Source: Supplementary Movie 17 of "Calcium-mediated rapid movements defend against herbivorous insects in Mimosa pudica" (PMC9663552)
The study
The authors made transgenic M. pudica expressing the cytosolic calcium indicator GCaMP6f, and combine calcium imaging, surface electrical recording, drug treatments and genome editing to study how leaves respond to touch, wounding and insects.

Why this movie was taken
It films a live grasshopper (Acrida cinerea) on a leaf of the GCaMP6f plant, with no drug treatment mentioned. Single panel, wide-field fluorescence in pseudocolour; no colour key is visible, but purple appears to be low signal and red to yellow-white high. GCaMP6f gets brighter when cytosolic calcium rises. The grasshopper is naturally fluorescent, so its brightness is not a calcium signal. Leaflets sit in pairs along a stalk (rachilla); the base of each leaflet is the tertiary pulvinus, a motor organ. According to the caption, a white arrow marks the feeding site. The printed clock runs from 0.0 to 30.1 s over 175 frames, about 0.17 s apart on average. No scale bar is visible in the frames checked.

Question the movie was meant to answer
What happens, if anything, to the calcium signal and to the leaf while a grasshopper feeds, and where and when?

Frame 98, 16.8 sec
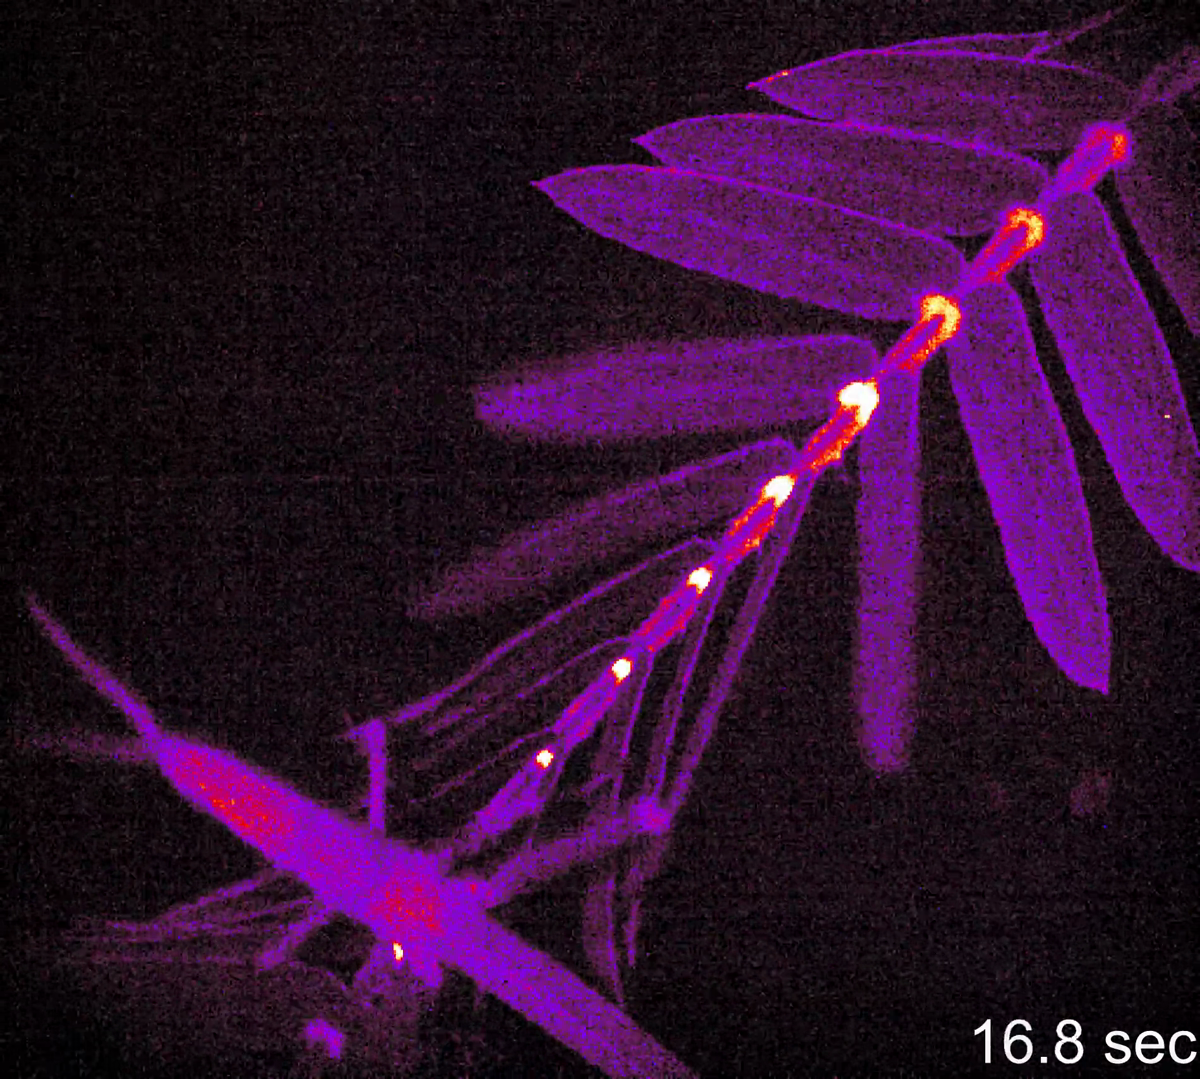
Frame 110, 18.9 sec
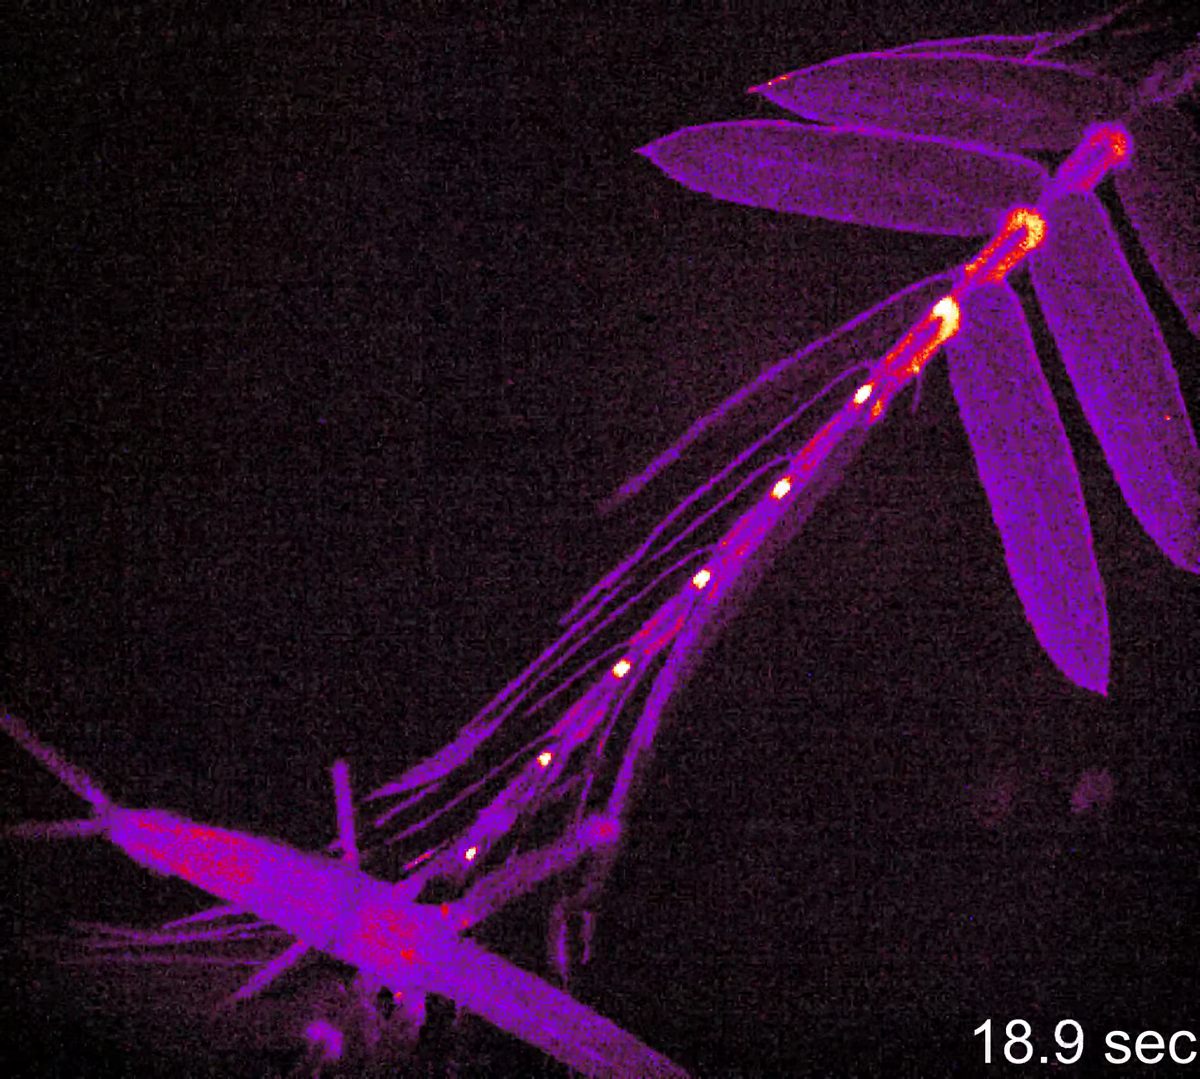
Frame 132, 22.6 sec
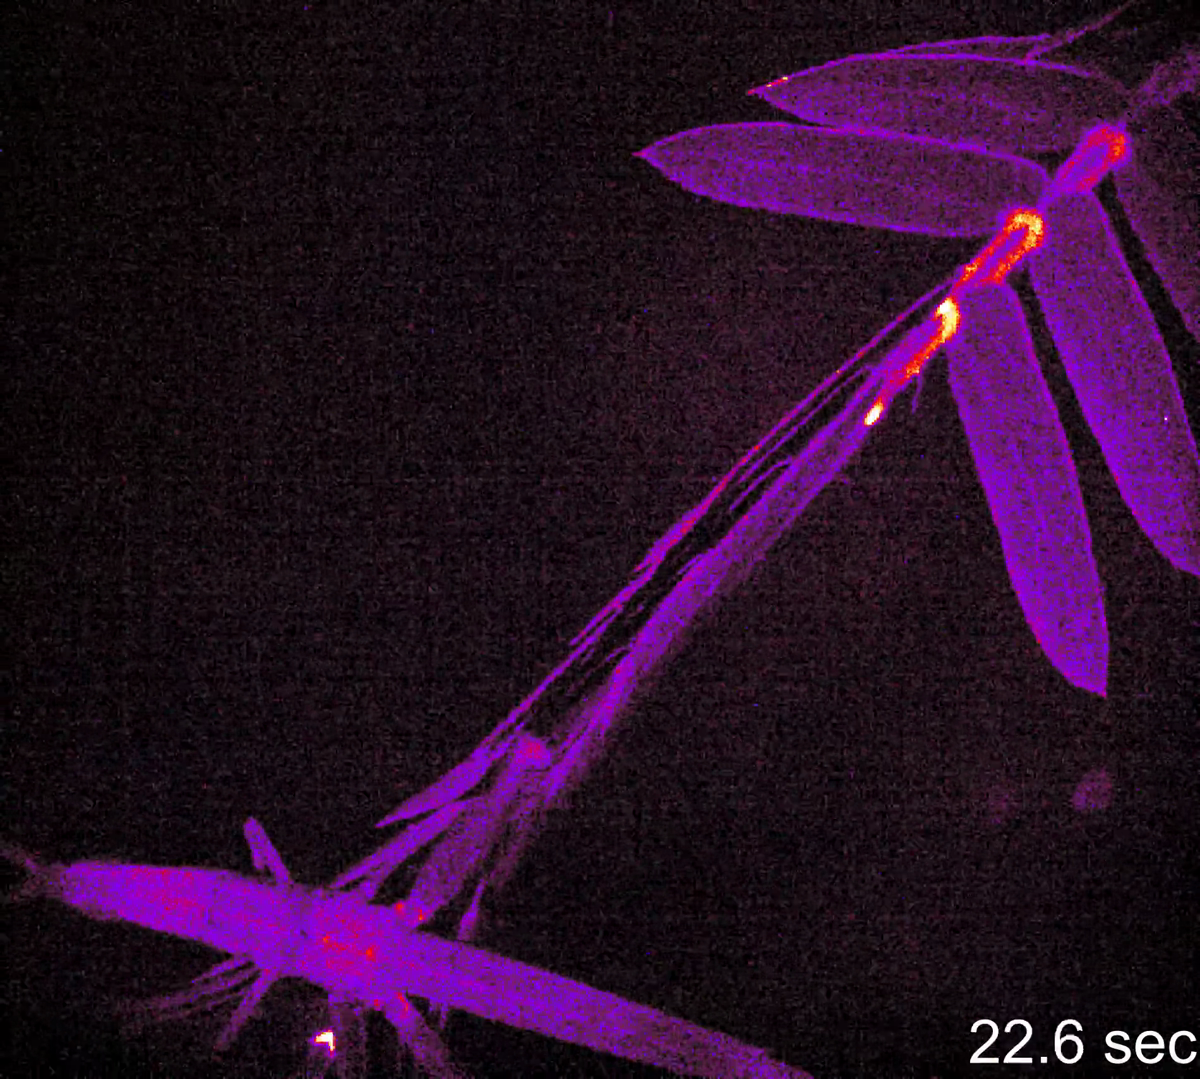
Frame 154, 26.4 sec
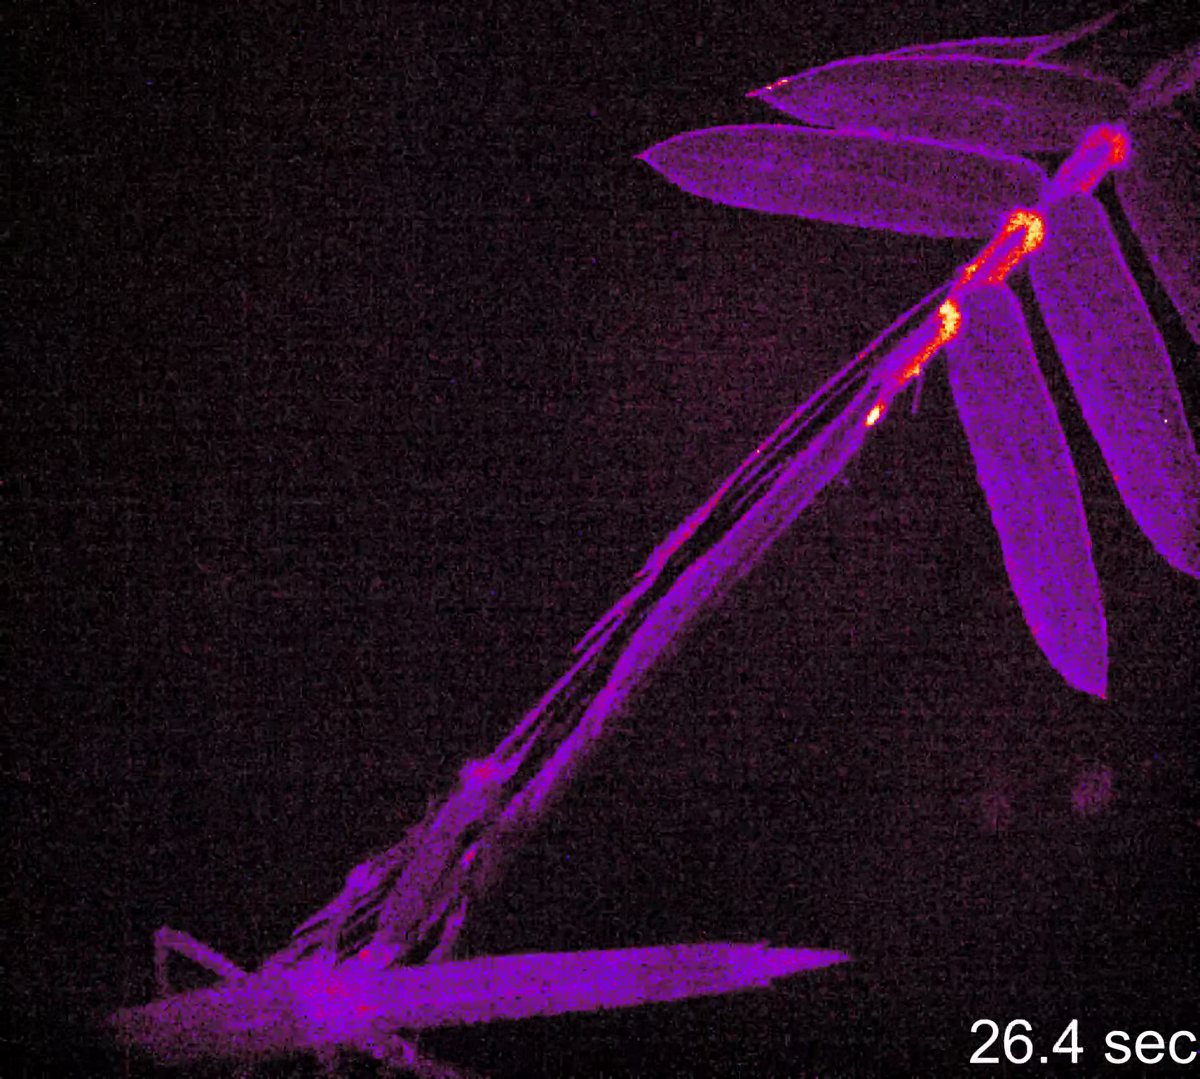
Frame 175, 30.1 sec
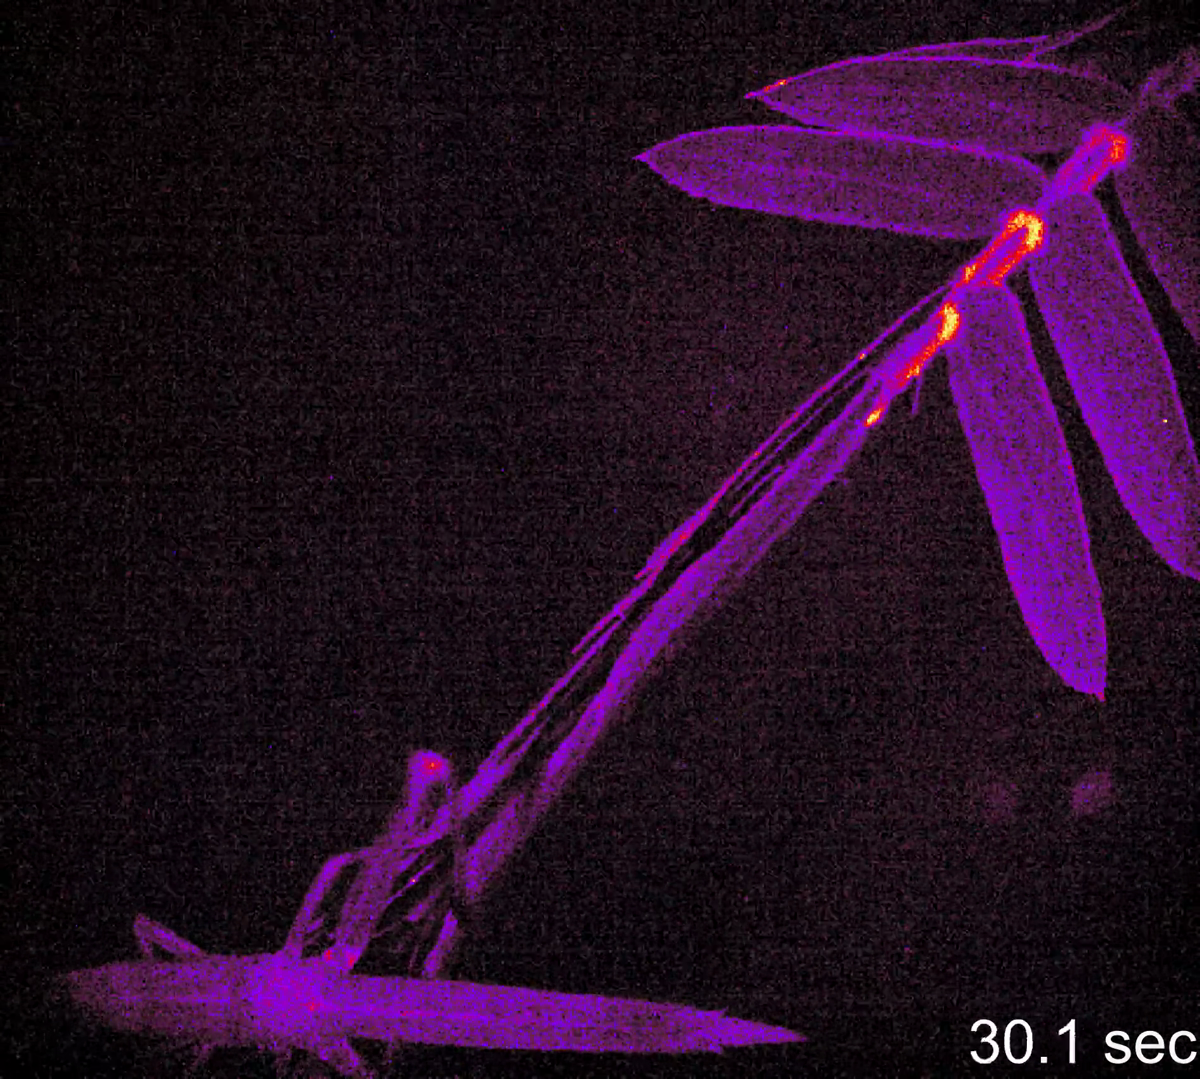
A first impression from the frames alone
Spread is asymmetric, and one pulvinus fires almost 7 s after its neighbour. Seen: the two neighbours of the bitten leaflet's base flare almost together (13.7 and 13.9 s). On one side five more pulvini follow within about 3.6 s. On the other, the next pulvinus stays dim and exposed until 20.6 s, is brilliant at 20.7 s, and its leaflet then folds. Relay steps of 0.5-1 s do not predict that delay. Inference: conduction may be weaker toward the tip, a slower second signal such as a xylem-borne wound factor may have arrived, or the insect may have started a separate event.

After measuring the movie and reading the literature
One leaflet base fires seven seconds late
While a grasshopper fed on one sensitive-plant leaf, a calcium wave jumped between leaflet bases about every 0.6 s towards the stalk, but the second base on the other side stayed silent for almost 7 s before firing; the wave probably stalled there and something later, the moving insect or the slower wound signal, set it off, but which one was not tested.

What caused the late flare is not tested here: there was no electrode, no insect-free repeat, and the insect was moving. The observation itself is real, as one pulvinus in one feeding event on one leaf. Pulvinus P-2, on the tipward side, stays dim and exposed through frame 120, then shows 301 white pixels at frame 121 and 589 at frame 122. Its neighbour P-1 fired 6.87 s earlier. On the basal side six pulvini fired in five steps of 0.5-0.7 s over similar spacing. That pace, about 3.8 mm/s by the figure's bar, is in the range of the paper's wound waves. Frames are continuous and a control pulvinus shows no drift.

"Asymmetric" says too much. The basal front failed as well: at P+6 one of two leaflets folded, and P+7 and P+8 stayed open. A tipward pause appears in 0 of 2 other movies able to show it, and the paper's mean rates in the two directions are close.

Pauses between neighbours occur in 2 of 5 movies opened, both basal. In Movie 2, without an insect, the first pair fires at 4.97 s and the second at 14.0 s, before a normal relay; Figure 1b shows this. In Movie 18, on the same leaf, P+6 flares alone and P+7 and P+8 follow together about 6.4 s later, under the walking insect.

Two triggers fit P-2. The insect lurched three times between 16.8 and 19.9 s, but only one lurch clearly displaced P-2 (about 1.9 px), 1.7 s early; the last lurch and the leg swing did not. No foot is seen striking it, movements before the bite fired nothing, and the lobe away from the visible legs lit first. The slow wound potential begins about 6-8 s after the fast one in Movie 10 (one trace, by eye), and cut Mimosa petioles show the same sequence with 10-25 s delays. Yet the slow Ca2+ rise in the rachilla is unlike P-2's one-frame spike, and the unfired basal leaflets did not follow by 30 s.

I commit to a stall plus a later trigger (85%), insect movement (40%) only slightly ahead of the slow wound signal (35%). The movie shows the event; the passages read do not describe it, and Figure 4 skips that moment. Conduction block and two-phase wound signals are known from petioles, so this is an undescribed single example of familiar behaviour.

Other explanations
1) Slow wound signal (variation potential, VP) after a failed fast wave: about 35%. For: wound signals in the paper are bimodal; in Movie 10's one tipward trace the second electrical shift starts roughly 6-8 s after the first at the electrode nearest the wound (by eye); Movie 2 has a 9 s insect-free gap; Movie 18 has a 6.4 s gap on this leaf, though with the insect walking over those pulvini. Against: the second rachilla Ca2+ rise is slow while P-2 spiked in one frame; P-2 was not recorded electrically; P+6's unfired leaflet and P+7 did not follow by 30 s, though they are further away.
2) One slow continuous wave into the tip, a true directional difference: about 10%. Against: 0 of 2 informative movies show a tipward pause; mean rates differ little (3.58 tipward vs 4.13 mm/s basal; 2.65 vs 3.11); the basal front also failed, at P+6/P+7. For: both means are slightly lower tipward.
3) Occlusion, display or editing artefact: under 5%; P-2 stayed visible and frames are continuous.
Missing test that cannot be run here: identical insect-free mid-rachilla wounds, both directions imaged with electrodes.

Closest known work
PMC9663552 (source, passages opened): same leaf and sensor; two-way propagation and a fast then slow wound signal; does not report a single late pulvinus during feeding.
PMC10198565 (passages opened), nearest independent paper: cutting a Mimosa leaf gives an action potential followed 10-25 s later by a VP (5 experiments), with block at the petiole-stem junction. Same: block and late second signal. Differs: petiole-stem junction, electrical only, no Ca2+, no insect. What is left as new is only that one pulvinus inside a rachilla fired about 7 s late during insect feeding.
PMC7284940 (not opened; abstract) and PMC11516152 (not opened; abstract; asymmetric response of adjacent pinnae after pinna removal, a different scale).

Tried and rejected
First ROI set had mistaken coordinates; redone from detected flare positions. Fire-LUT inversion did not fit the palette (median residual 28), so onsets use white-pixel counts, not calibrated Ca2+. First frame-difference script failed on a missing module. The P0 onset at frame 111 is rejected: its ROI is covered by insect and folded leaflets. Movie 18's one-frame rise at P+7, frame 118, was not inspected and may be the fluorescent insect crossing the ROI; it is not counted. My earlier wording that Movie 18 pulvini fire singly was wrong: P+7 and P+8 flare together at frame 132. Duplicate-frame search negative. No touch-only movie was opened.

